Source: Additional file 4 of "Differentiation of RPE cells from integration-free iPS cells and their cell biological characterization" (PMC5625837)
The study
The authors reprogram human skin fibroblasts to induced pluripotent stem cells (iPSCs) with a nonintegrating RNA, differentiate these into retinal pigment epithelium (RPE) cells, and test the cells' structure and functions in culture and after injection into mouse eyes.

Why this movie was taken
It is part of the live-cell examination of organelle trafficking. Human iPSC-RPE cells (probably iPSC line 2, the paper's default; no mutation or drug treatment is mentioned) were grown about 8 weeks on laminin-coated chambered coverglass, incubated for 1 h with 100 nM LysoTracker Red, washed, and imaged at 37 °C on a spinning disk confocal with a 63× oil objective. The single panel shows LysoTracker in red-orange, a dye that labels acidic organelles including endolysosomes; cell borders and nuclei are not labelled. Acquired at 1.9 frames per second, played at 10 frames per second; no clock is printed. Scale bar 5 µm.

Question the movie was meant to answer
How do the labelled organelles behave over time in these live cells?

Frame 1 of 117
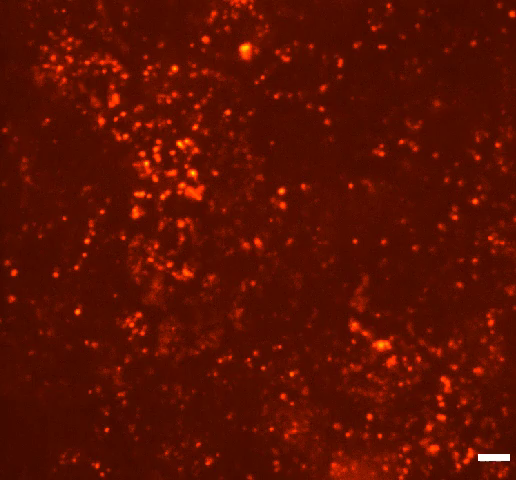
These RPE cells run a large degradative system: in the eye each cell engulfs shed photoreceptor tips every day and digests them in lysosomes. V-ATPase pumps protons into late endosomes and lysosomes, and LysoTracker, a weak base, becomes protonated and trapped there, so each bright spot reports an acidic lumen rather than a particular protein. In other work, kinesin and dynein carry these organelles along microtubules, with pauses, tethering and fusion between runs; in polarized RPE many microtubules run apical to basal, so organelles may also leave the focal plane. The recording, about a minute long, asks whether iPSC-derived RPE cells move their endolysosomes this way.

At the start, the cells hold many separate acidic organelles, mostly around 1 µm or less across, so acidification is working. They are unevenly distributed: dense groups, probably perinuclear, contrast with sparse areas that could be nuclei, peripheral cytoplasm, or regions shaded by melanin. Larger bright bodies, 2–3 µm wide, may be enlarged endolysosomes or tight clusters that the optics cannot separate. Hazy patches are probably organelles above or below focus. Beside the densest group, several organelles line up in a row, perhaps along a microtubule or cell edge. One frame cannot show which ones are moving.

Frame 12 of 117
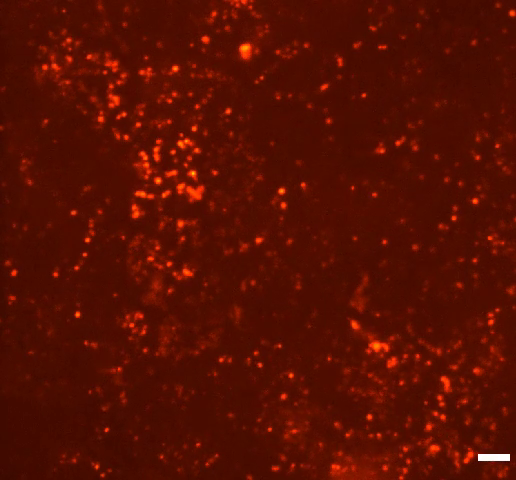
Within these first six seconds a minority of endolysosomes in these RPE cells already make clear directed runs. In the lower dense region one organelle covers about 3.3 µm in a nearly straight line in 2.6 seconds, near 1.2 µm/s, pauses for roughly two seconds, advances almost another micrometre and stops. A fast, straight run broken by a pause is what motor transport along a microtubule looks like, although neither is labelled. Beside the lined-up row, a lone organelle that had faded reappears, moves about 1.5 µm toward the row in two seconds and parks, brightening as it travels, so its path probably rises into the focal plane.

Most acidic organelles stay where they were, which suggests they are tethered, crowded or between runs. In the dense group, neighbours shift by less than about 1 µm and change contact without being carried away, and the row and the largest bodies keep their places, so the row looks like parked organelles rather than a moving train. One larger body near the lower dense region changes outline, which fits a tight cluster rearranging; fusion or fission cannot be resolved. The brightest organelles dim slightly and the number detectable falls by about a tenth, more likely from bleaching than loss of acidity.

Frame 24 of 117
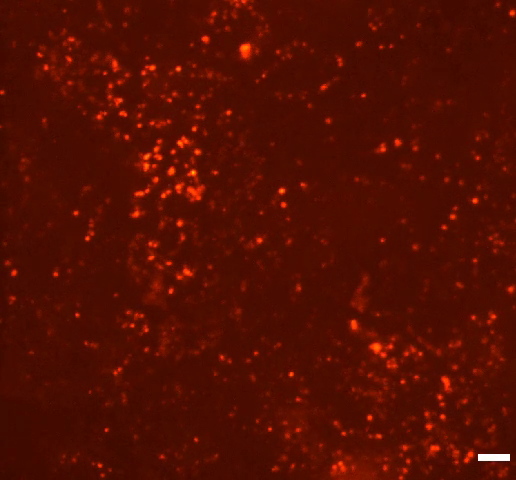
A bright endolysosome in the lower sparse cytoplasm now leaves the spot it had held and travels steadily away, about 2.2 µm in six seconds along a straight path, near 0.35 µm/s, dimming as it goes. Its direction holds throughout, so motors are probably pulling it against drag or with brief pauses, along a track that tilts slightly out of focus.

The two organelles at the lower end of the row are lost. First one fades over about two seconds, then its neighbour within about one, both nearly in place while the upper members stay put. Fading one after the other without sideways travel fits departure from the focal plane better than transport along the row; loss of acidity cannot be excluded. Across the field, most organelles change position no more at this moment than at any other, so this is a local event and not a burst shared by the cells.

In the dense group, contacts keep changing. At its edge facing the row, organelles line up into a compact column that then loosens into separate organelles within roughly a micrometre, suggesting reversible crowding or tethering rather than fusion. The largest upper body remains fixed, so movement is selective. Most organelles keep their dye, and nothing suggests a general loss of acidity.

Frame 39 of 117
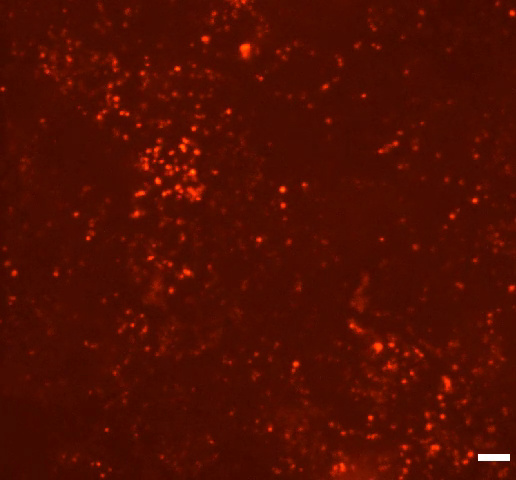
Over these eight seconds, two endolysosomes in the sparse cytoplasm between the dense regions make slow, directional progress. One continues its earlier run for another 1.3 µm in about three seconds, dims, then stops and stays parked. A brighter one nearby begins to creep about 1.7 µm in one direction, near 0.2 µm/s, and later trails a short beaded tail, perhaps a second organelle following it. Free diffusion would more likely wander, so probably motors are pulling against drag or with brief pauses, or the organelle's microtubule is itself shifting. In other cultured cells, directed lysosome movement has a median near 0.6 µm/s (PMC3908945), so these are slow.

Other organelles rearrange locally. A neighbouring pair in a sparse area becomes joined by a thin, beaded bridge, and one larger body near the lower dense region stretches diagonally toward its neighbour. Either could be organelles aligning on a shared track or a lysosome tubulating; the resolution cannot decide. In the dense group, a bright central body separates into smaller spots, as a touching pair or a fission would, and the column at the edge facing the row gathers again before loosening once more, so crowding there is reversible.

Some isolated organelles fade while neighbours stay bright, suggesting exit from focus more than bleaching alone.

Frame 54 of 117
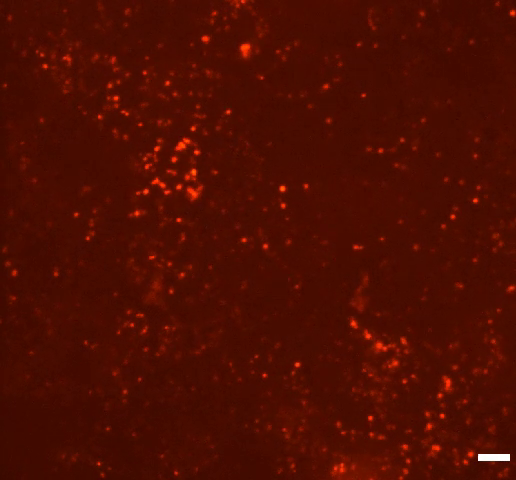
The RPE cells keep reshuffling their endolysosomes locally, while one makes a short, fast run. Between the dense regions, a second organelle brightens about 2.3 µm from an existing one within half a second to a second, almost in place, so it most likely rose into focus rather than separating from its neighbour. The existing organelle then moves away about 1.7 µm in three seconds, covering over a micrometre of that in a single second, and parks. A burst near 1 µm/s followed by a stop fits a motor run ending in tethering or detachment.

Lower in the sparse cytoplasm, one body stretches and resolves into two over about four seconds; one part stays while the other draws roughly 2 µm away. Motors probably pulled an overlapping pair apart, though fission remains possible.

In the dense group, organelles leave the middle and those remaining form arcs around a gap, including a new chain along its lower side. Some shift less than a micrometre; others fade, so they may have left the focal plane. An unlabelled organelle such as a melanosome could be excluding them from the gap, but that is a guess.

The beaded line in the upper sparse cytoplasm breaks into separate spots, and the diagonal body near the lower dense region resolves into discrete organelles strung toward its neighbour. Both now look more like temporary alignment than tubulation. The largest upper body still holds its place.

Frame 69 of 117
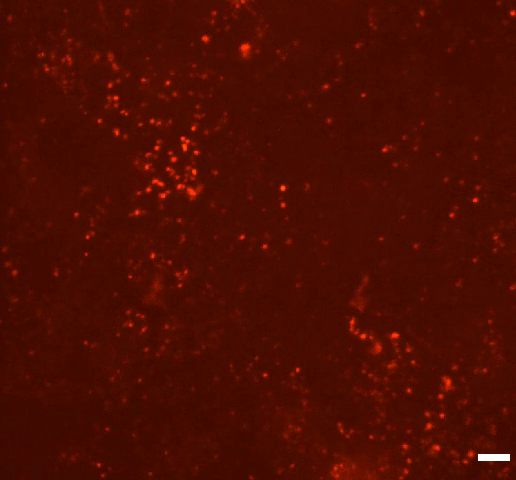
The RPE cells rearrange several local groups of endolysosomes, and one organelle makes a directed run. About three seconds in, within roughly a second, the string leading into the lower dense region is remodelled: its end body becomes a short upright pair and the next spot resolves into two. Almost together, the loose row in the upper sparse cytoplasm draws its outer member in and becomes a compact cluster. Organelles elsewhere do not jump in that second, so neither a break in the recording nor a signal shared by the cells needs to be invoked. The new arrangements then last about four seconds, consistent with renewed tethering or crowding.

Along the outer side of the lower dense region, a single organelle leaves its place and travels about 2.2 µm in four seconds, near 0.5 µm/s, with one change of direction. Motor transport is the likeliest cause, perhaps with a switch between tracks.

Above the lower dense region, one isolated organelle goes from an elongated pair to a compact spot, dims over about two seconds and then vanishes abruptly, almost in place, while neighbours stay bright, probably leaving focus. In the upper dense group, organelles now partly occupy the earlier gap, weakening my guess of an obstructing melanosome. The vertical pair between regions barely moves.

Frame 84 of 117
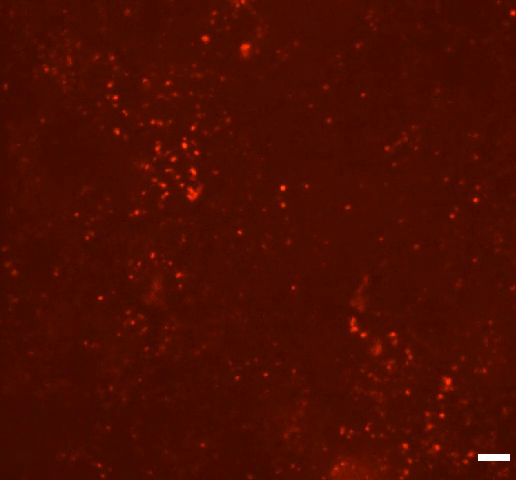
The RPE cells keep exchanging endolysosomes between parked groups and the cytoplasm around them. In the lower dense region, the organelle already under way travels about another micrometre, docks beside a neighbour and stays there, as expected if a motor run ends in tethering or capture.

In the upper dense group, most of the chain along its lower side disperses or leaves focus within about three seconds. The notched cluster at the group's corner, 2–3 µm across and in place since the start, tightens while a neighbour draws close to it, and brightens slightly. Some chain members may have joined it, but I cannot follow them in; lobes still show within it, which favours tethering or crowding over completed fusion.

The compact cluster in the upper sparse cytoplasm reopens late into a beaded diagonal about 3 µm long. With the earlier contraction, this makes reversible spacing along a shared track more likely than fusion.

Several single organelles appear midway in previously empty cytoplasm and persist, having arrived by transport or risen into focus. Meanwhile the vertical pair between regions and the largest upper body stay put, so mobility remains selective. Faint organelles are becoming harder to detect, probably through bleaching, while many retain their acid-trapped dye.

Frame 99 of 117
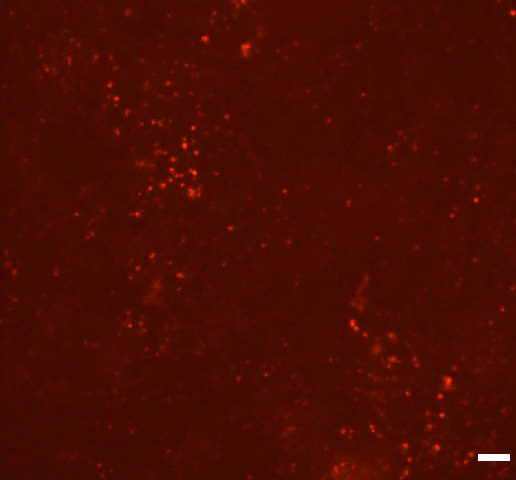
At least one endolysosome now makes a trackable run and then parks. The lone organelle below the upper dense group, which rose into view between the dense regions about 20 seconds earlier and had since drifted only slowly, travels about 1.7 µm toward that group in roughly 2.5 seconds, near 0.65 µm/s, then holds still for more than five. A straight run and abrupt stop fit motor transport followed by tethering or motor detachment, though the motor's identity is unknown.

The long-parked vertical pair between regions breaks up. Its fainter member starts to drift and fade first, over several seconds. The brighter one then loses about half its signal within a second while shifting about half a micrometre, and holds that dimmer level in its new place. Departure from focus explains these losses better than steady bleaching; loss of acidity remains possible. The diagonal in the upper sparse cytoplasm thins and separates more gradually over the same seconds.

In the dense group, organelles form an arc that straightens into a beaded line beside the notched cluster. That cluster rounds, then looks dimmer and looser, again favouring reversible crowding over fusion.

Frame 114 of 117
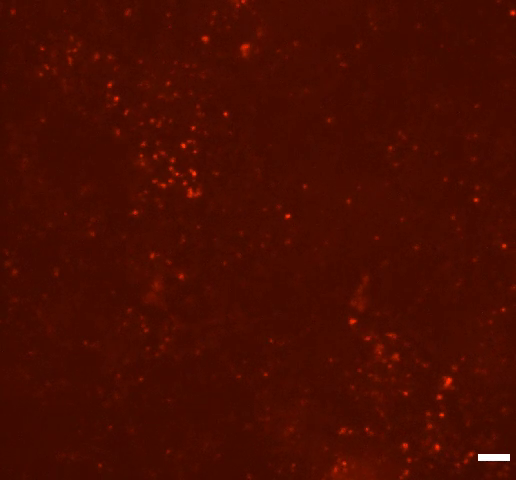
An endolysosome reverses along its own path. The organelle that had run toward the upper dense group and parked now travels back about 1.6 µm in three seconds, near 0.5 µm/s, and stops within a fraction of a micrometre of where that run began, losing half its brightness on the way. An out-and-back trip over the same line suggests opposing motors on one track, as described for RPE phagosomes and endolysosomes (PMC8930850), although recoil of a tether or a swinging microtubule could do the same. The dimming suggests the path tilts out of focus.

Nearby, another organelle comes into focus while moving: it first shows faintly, then travels about 1.3 µm in a second and a half, brightening roughly tenfold, and parks where a faint organelle had been lying. It stays there for six seconds. The dim survivor of the old pair, about 4 µm away, is still visible beside it before fading, so it was not the source.

In the last two seconds, an organelle in the lower sparse cytoplasm stretches and a brighter part draws away from it, as an overlapping pair pulled apart or a fission would.

In the dense group, the beaded line loses its outer members while others appear on the same flank. The notched cluster shows separate lobes again, strengthening the case for reversible crowding over fusion. The largest upper body remains fixed.

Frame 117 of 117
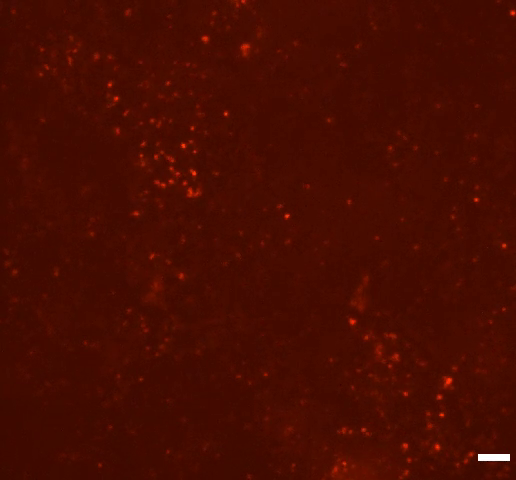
One endolysosome makes a last run while most of the RPE cells' organelles hold their positions. In the lower sparse cytoplasm, the part that had just drawn away from a stretched organelle travels about 1.7 µm farther in a second and a half, near 1 µm/s, fading almost to nothing as it goes, while its neighbours persist. It probably moves along a microtubule that leaves the focal plane; loss of acidity cannot be excluded. In the dense group, organelles shift by less than about half a micrometre, the notched cluster keeps its lobes, and the recent arrival nearby stays parked, as expected if the majority are tethered, crowded or between motor runs.

Across the minute, these cells maintain many acidic endolysosomes: most jostle locally, while a minority run at roughly 0.2–1.2 µm/s, pause, stop and in one case reverse. That pattern fits bidirectional microtubule transport, but no motor or track was labelled. Organelles drew apart and together repeatedly, but no fusion or fission was resolved. The gradual loss of faint organelles more likely reflects bleaching and focal drift than failing acidification.

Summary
RPE cells degrade engulfed material in acidic endolysosomes, which V-ATPase acidifies and, in other work, kinesin and dynein move both ways along microtubules (PMC8930850). Over about 61 s, these cells kept many such organelles in the same broad territories while their local arrangement changed. Of those that could be followed for about five seconds, nine in ten or more moved less than 0.5 µm and about 0.5–3% moved more than 1 µm, a minimum because fast or fading ones are lost. A few ran: about 4 µm in the lower dense region, at up to 1.2 µm/s with a pause (0–6 s); about 3.5 µm in the lower sparse cytoplasm at 0.35 µm/s (6–15 s); a creep at 0.2 µm/s (12–20 s); a short run near 1 µm/s between the regions (22–25 s); and a fading one near 1 µm/s at the end. One organelle ran 1.7 µm toward the upper dense group (44–46 s), parked, and returned to its starting point (52–55 s). Clusters and beaded rows formed and broke up locally without resolved fusion, and no rearrangement swept the whole field. The largest upper body held its place to within about 0.2 µm, which argues against sideways drift. By the end, fewer than half of the organelles were still detectable and the rest dimmer, most likely from bleaching and focal changes.

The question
The movie answers this partly. The labelled organelles are dynamic but selective: most jostle or stay parked, and a minority move directionally, pause, stop and can reverse. Frames 1–12, 12–30, 43–49 and 84–107 give the best evidence for directed movement. Frames 54–99 show reversible clustering, and frames 1, 69 and 117 show both the lasting territories and the fixed large body. Motors, tracks and cell borders were unlabelled, so transport mechanism and polarity remain unknown. Movement through depth and fading prevent a reliable estimate of the mobile fraction. Fusion, fission and true loss of acidity cannot be settled.

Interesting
One organelle went out and back over the same line with a five-second stop between. Opposing motors on a single track would explain it, as would elastic recoil. Confidence is high for the path, low for the cause. Imaging with a microtubule label, and with dynein or kinesin inhibited, would help.

Two hazy patches, one below the upper dense group and one leading into the lower group, stay fixed and keep more than half their signal, while the sharp organelles that survive keep about 40%. They could contain autofluorescent lipofuscin, or be deep clusters exchanging organelles or dye. Confidence is high that they persist, low on their identity. Unstained cells, spectral imaging and z-stacks would test this.

The largest upper body stays put while smaller organelles near it change. Tethering or melanosome association might hold it; size alone is less likely, since swollen lysosomes in other cells diffuse less but are actively transported as fast as small ones (PMC3908945). Confidence is high for immobility, low for cause, since this is one body. Tracking many organelles by size, with microtubule and melanosome labels, would help.

Clusters loosen and regroup within seconds. Weak tethering, for example to the endoplasmic reticulum, which restrains endolysosomes in other cells (PMC8316374), or shared tracks could keep lysosomes close without fusing. Confidence is moderate, as optical overlap can mimic clustering. Two-colour LAMP1 and dextran-cargo imaging at higher resolution, with nocodazole, would separate contact, fusion and microtubule dependence.

